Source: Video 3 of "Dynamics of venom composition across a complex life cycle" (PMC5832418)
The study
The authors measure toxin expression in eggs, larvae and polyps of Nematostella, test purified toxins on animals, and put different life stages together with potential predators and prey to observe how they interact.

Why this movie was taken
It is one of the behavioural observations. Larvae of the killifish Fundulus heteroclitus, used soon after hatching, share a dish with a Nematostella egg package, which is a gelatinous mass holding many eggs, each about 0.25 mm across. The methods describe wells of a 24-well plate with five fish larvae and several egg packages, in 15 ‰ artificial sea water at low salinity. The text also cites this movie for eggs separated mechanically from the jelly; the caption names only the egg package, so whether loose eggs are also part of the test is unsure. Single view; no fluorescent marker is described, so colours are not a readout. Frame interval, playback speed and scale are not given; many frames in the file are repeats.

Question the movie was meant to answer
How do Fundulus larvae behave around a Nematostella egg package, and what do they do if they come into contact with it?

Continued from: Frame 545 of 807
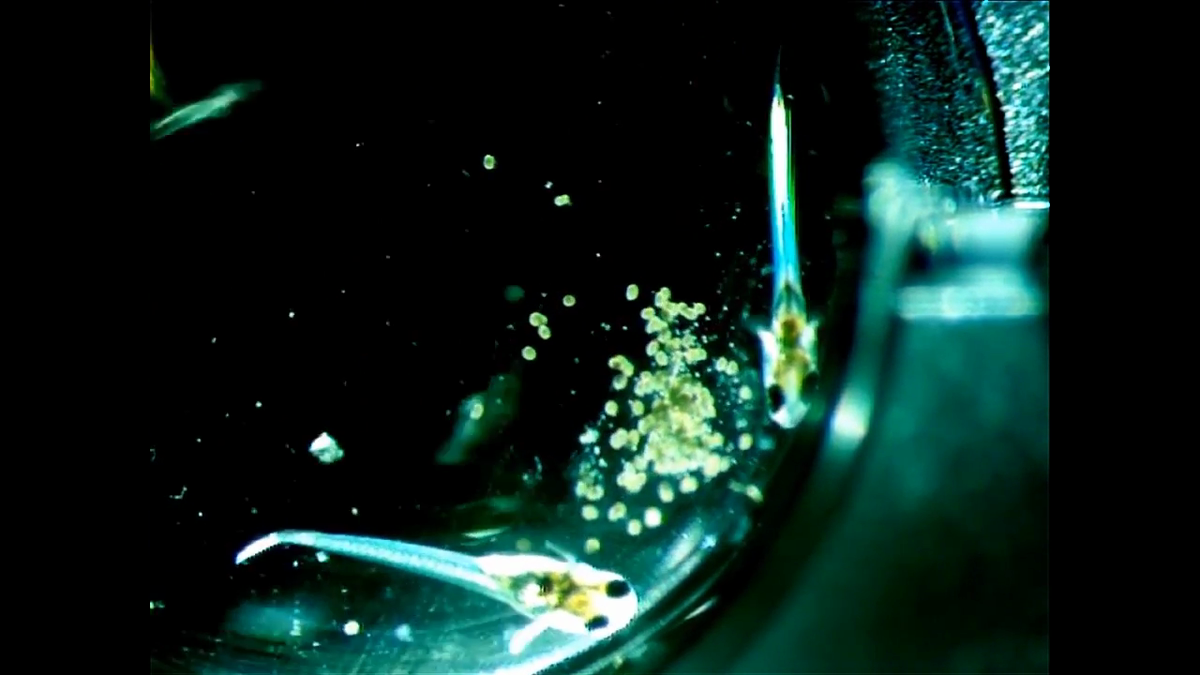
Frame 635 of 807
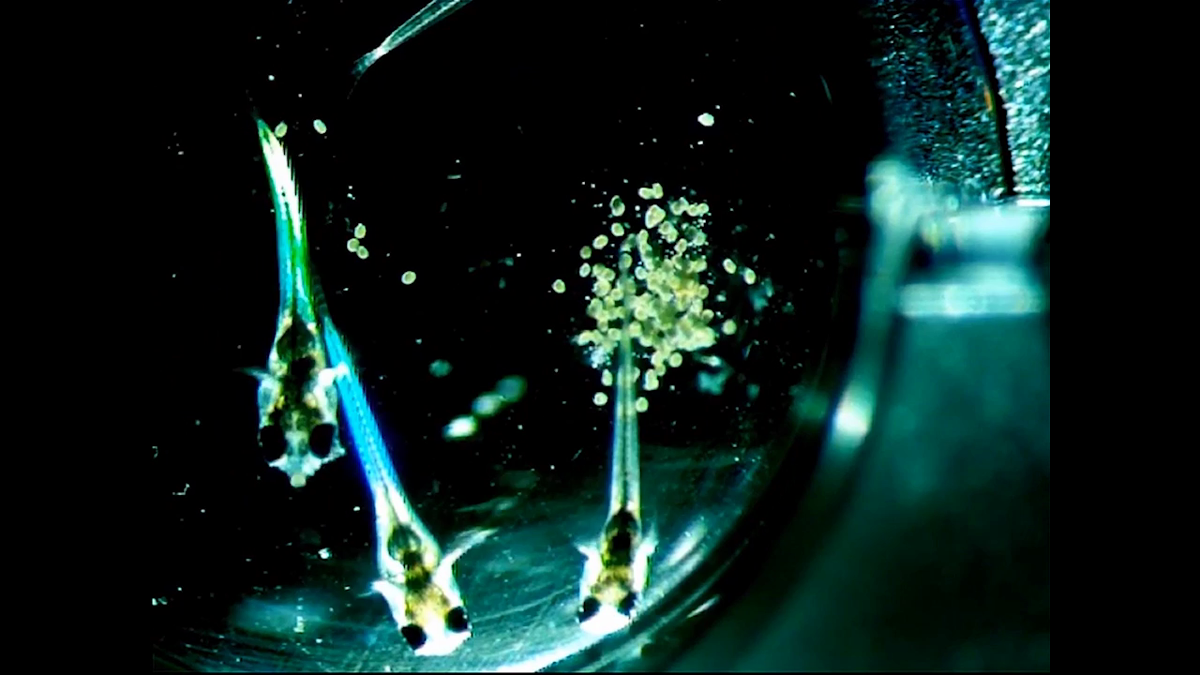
A second scene opens here after a break of unknown length, and a killifish already has an anemone egg at its mouth. The authors' caption between the scenes says that a larva swallows and ejects an egg. The larva away from the clutch carries a pale, rounded body against its lips, the same size as the loose eggs nearby, so it is very probably an egg. How it was captured is not shown, and this single view cannot tell a grip of the jaws from sticky jelly. Another larva overlaps this one, its head free of eggs.

A third killifish lies with its tail across the clutch, without visible struggle. Its head faces the dish wall beyond the eggs, its trunk is almost straight and its pectoral fins are spread, a posture that fits hovering. Eggs appear in front of the tail, so it probably lies within or beneath the package, although touch with jelly is unproven. They do not bunch along the tail as during the earlier entanglement.

The dish view is the same, but no individual fish can be followed across the break. The clutch is now away from the wall, rounder and still mostly together, so some jelly probably binds it. When or how it moved cannot be said.

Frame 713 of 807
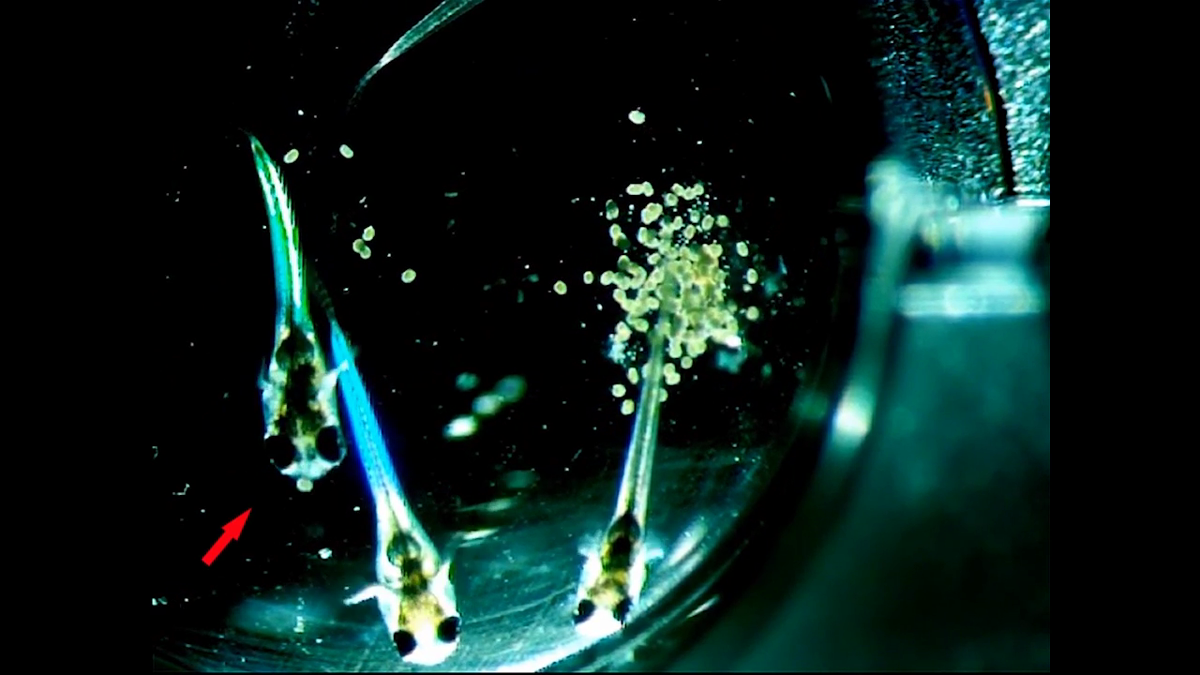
The killifish repeatedly works an anemone egg in its mouth: it spits the egg out, takes it back, then draws it wholly in and returns it to its lips. The egg first sits at the lips, slips partly into the mouth, then stands free in the water about half an egg width ahead. The next moment it is back against the jaws. Later it vanishes behind the upper jaw as the snout margin becomes smooth and rounded, stays hidden for several frames, and reappears at the lips by the current frame. The authors' arrow singles out this place.

The movements fit suction and expulsion, in which a fish expands its mouth to pull water and food in and reverses the flow to push it out. The free gap argues against an egg simply glued to the snout, though a jelly thread could help it return. The intake fits the authors' wording "swallows", but the egg comes back, so it has probably gone no further than the mouth. Taste, stings, toxin, or difficulty handling so large an item could each explain the return.

The larva under the clutch swings its tail gradually while its fins keep working. The egg mass shifts the same way, yet a lone egg just outside barely moves, so jelly or local water probably couples tail and eggs. It does not struggle, so this contact, if real, provokes no visible alarm.

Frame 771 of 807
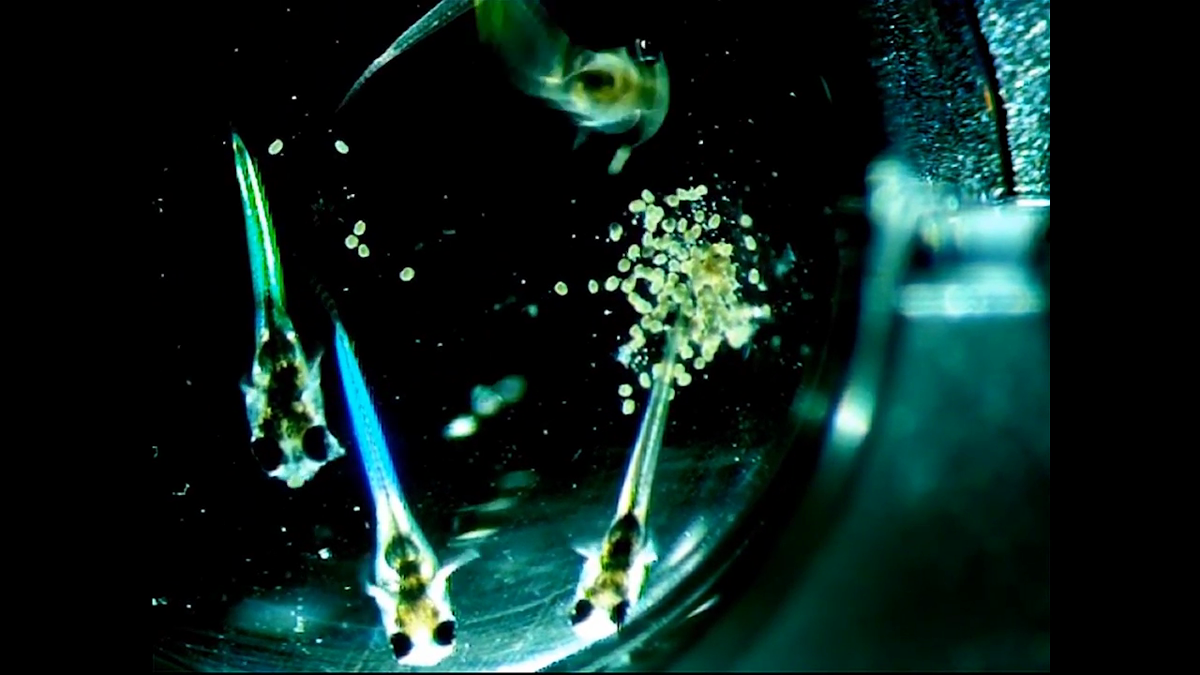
Two killifish now test single eggs at their mouths, and neither visibly keeps one. The larva seen mouthing an egg draws it partly in, lets it slip back to its lips, then takes it wholly inside, where it stays hidden for about ten frames. It then shoots the egg out to almost an egg width ahead of the snout, and soon has it back against its lips, where it is by the current frame. Repeated intake and expulsion fits a fish that still treats the egg as a possible food item but does not pass it on to the gut. Whether taste, stings, maternal toxin or sheer size stops it cannot be told.

A second larva darts in from the far edge straight to a drifting loose egg. The egg rides against its lips for a moment, partly hidden by them, as the fish slows with fins spread. It then drifts a little ahead of the snout, and the fish spins away in a blur, leaving the egg outside. Mouth contact is likely. A brief bite and rejection is plausible, but the egg is never seen fully inside, and the bow wave could have pushed it along.

The larva under the clutch remains calm.

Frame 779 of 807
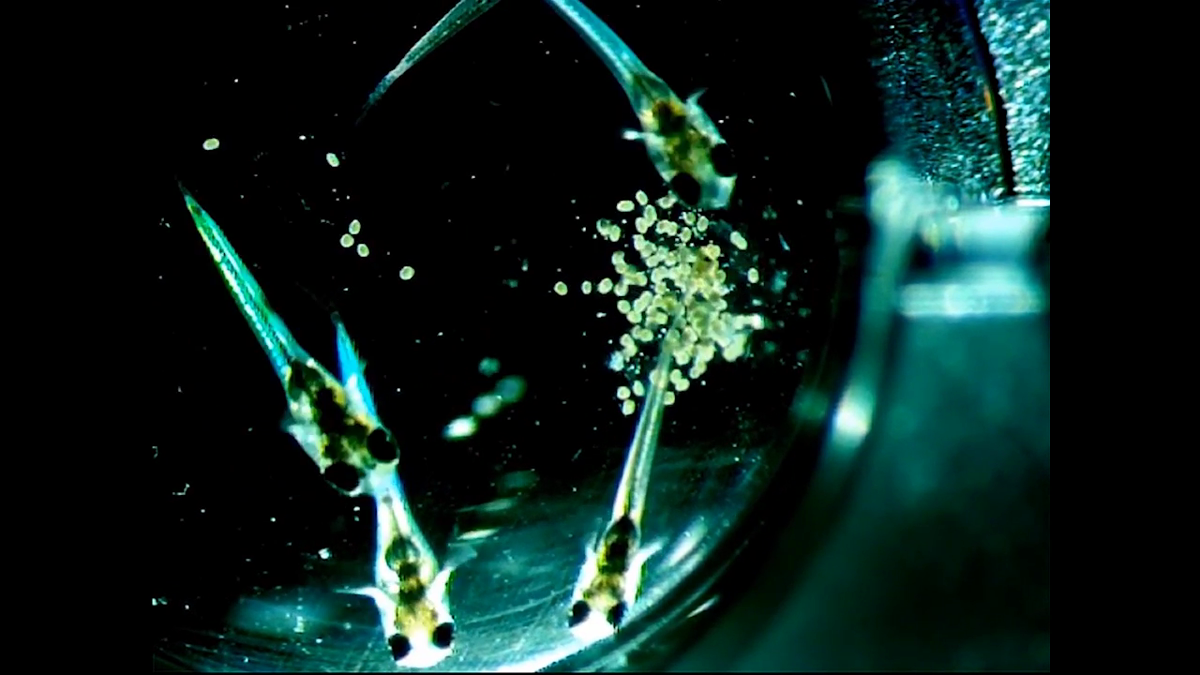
The killifish sampling an egg expels it again, this time nearly two egg widths ahead of its snout, and then goes after it, which fits feeding rather than alarm. The larva bends its trunk and tail strongly, swings its head toward the neighbouring fish and moves forward with the egg again just ahead of its mouth. By the current frame the trunk is straight and the snout overlies the neighbour's bright tail. A small dark patch against that tail, close to egg size and just beyond the snout, is probably the egg seen in silhouette, so it has not yet been retaken. The clear water gap fits active expulsion rather than passive release, and the chase shows that expulsion does not end the fish's interest.

The second larva turns to face the clutch and brings its snout to the edge, fins spread. A loose egg lies beside its flank near a pectoral fin during this turn, possibly the one it had just mouthed, and is then lost to view as the fish settles. It hovers there without recoil, but no bite is clear.

The larva under the clutch stays calm.

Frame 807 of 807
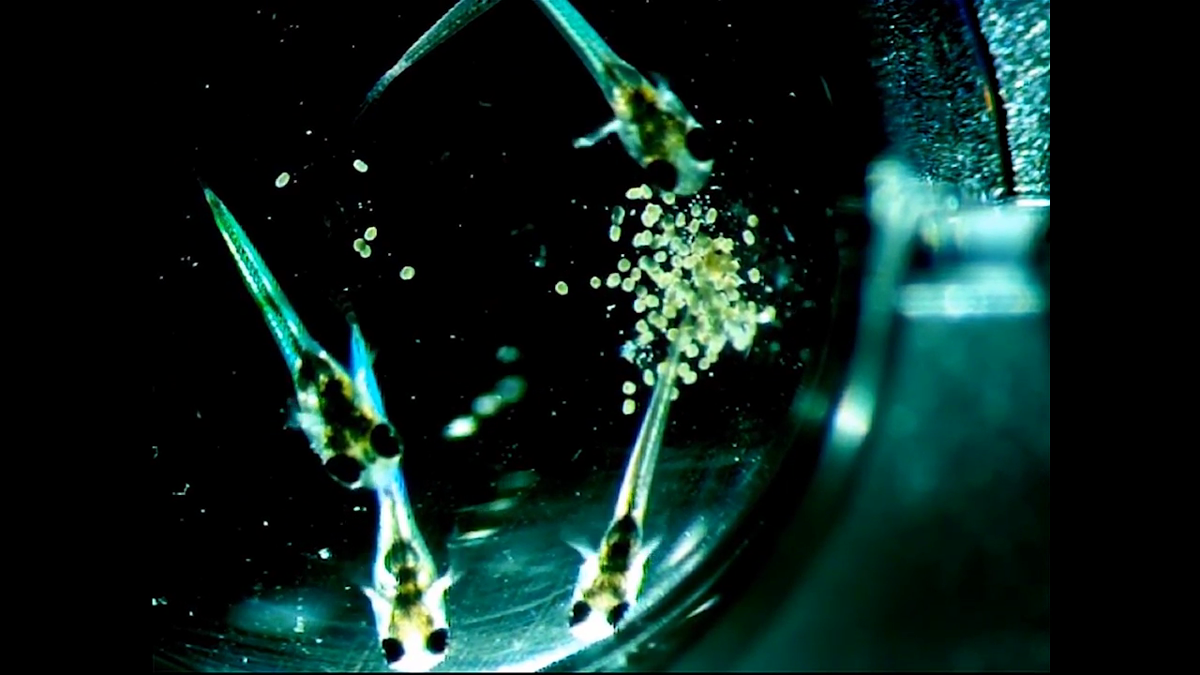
The killifish probably takes its egg in and expels it once more, and the movie ends with the egg still not visibly kept. The larva glides slightly and stops, then opens and folds a pectoral fin. The egg-sized dark patch ahead of its snout closes on the lips and vanishes. It later reappears against the neighbour's tail, farther from the mouth, and then moves back toward the jaws. A passing egg or particle could look similar, but the sequence matches the earlier rounds of intake and expulsion, so this is probably another one. Loose eggs behind the fish drift quickly at first, then almost halt, as the water stirred by its turn slows.

The larva at the clutch edge slips back slightly early on, then holds with fins working and snout close to the eggs. This is probably fin braking rather than avoidance; no snap or recoil follows. The larva under the clutch stays calm.

Overall, contact ranges from violent struggle in the first scene to tolerance in the second, with repeated intake and expulsion of a single egg. No fish is visibly disabled. Chemical deterrence could explain the expulsions, but stings, taste, toxin and egg size cannot be separated here.

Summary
Newly hatched killifish, visually guided hunters, share water with anemone eggs that cannot flee and are bound in clear jelly that can carry stinging nematosomes (PMC4877951). Some toxins are reported to be deposited in the egg by the mother (PMC9842752). The movie has two scenes separated by a caption and an unknown time. In the first, larvae hovered on fin strokes from 193 to 349, one with its tail over the clutch and its mouth turned away. At 411 that larva bent into a C around the clutch and by 419 had driven itself into the eggs. At 433 eggs clung to its trunk and tail, probably by jelly. It struggled and paused repeatedly, and was gone by 487. Between 513 and 545 two larvae swam or idled beside the clutch without lunging or recoiling. In the second scene, from 635, one larva held an egg at its lips, and another rested calmly with its tail across the clutch. The egg was spat and retaken at 681–683, drawn fully in and returned at 707–713, drawn in and shot out at 737–749, and expelled and chased at 773. A second larva probably mouthed another egg at 755–761 and spun away. At 807 the fish hovered, none visibly disabled.

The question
The movie answers the behavioural question, but not its cause. Around the package the larvae mostly hover or pass by, without clear attraction or avoidance (193–349, 513–545). When one turned violently with its tail over the clutch, it became entangled and took several efforts to get away (411–487); the authors' caption calls this touching and escaping. Apparent contact in the second scene brings no alarm (635–807). A single egg is treated as possible food: one larva takes it wholly into its mouth twice (707–711, 737–747) and gives it up each time, probably with a further round at 783–797. The authors' caption says the larva swallows and ejects an egg; the frames show it going into the mouth and coming out, not reaching the gut. The fish keeps retaking the egg, so final rejection is not shown. Nothing here separates toxin, stings, taste, egg size and sticky jelly as causes.

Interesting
1. Jelly may be a mechanical defence. Eggs trailed the struggling fish in strands and rode on its tail tip, then mostly regrouped (433–495), suggesting sticky, elastic jelly. I am moderately sure of the stickiness, unsure of any protective value. Test: measure jelly adhesion and stretch, and offer jelly containing inert beads without nematosomes.

2. Similar apparent contact gave opposite responses: struggle at 411–433, calm at 635–807. These are separate scenes, so individuals and clutch history may differ. Nematosome discharge may be patchy or used up, fish may habituate, or the calm tail may lie beneath the jelly without touching it. Confidence is low. Test: film from two angles, track individuals, and count discharged capsules on skin after contact, using fresh and previously disturbed packages.

3. Expulsion did not end interest. The same egg was expelled to between half and nearly two egg widths from the snout (681, 749, 773), and each time the fish brought it back or went after it. Repeated sampling may be a taste test, handling of an item too large, or slow learning of an unpalatable prey. Confidence is high for intake and expulsion, low for the cause. Test: high-speed filming of the jaws, with intact eggs, toxin-depleted eggs, and plain and toxin-coated food pellets of the same size, scoring retention, number of retakes and final refusal.

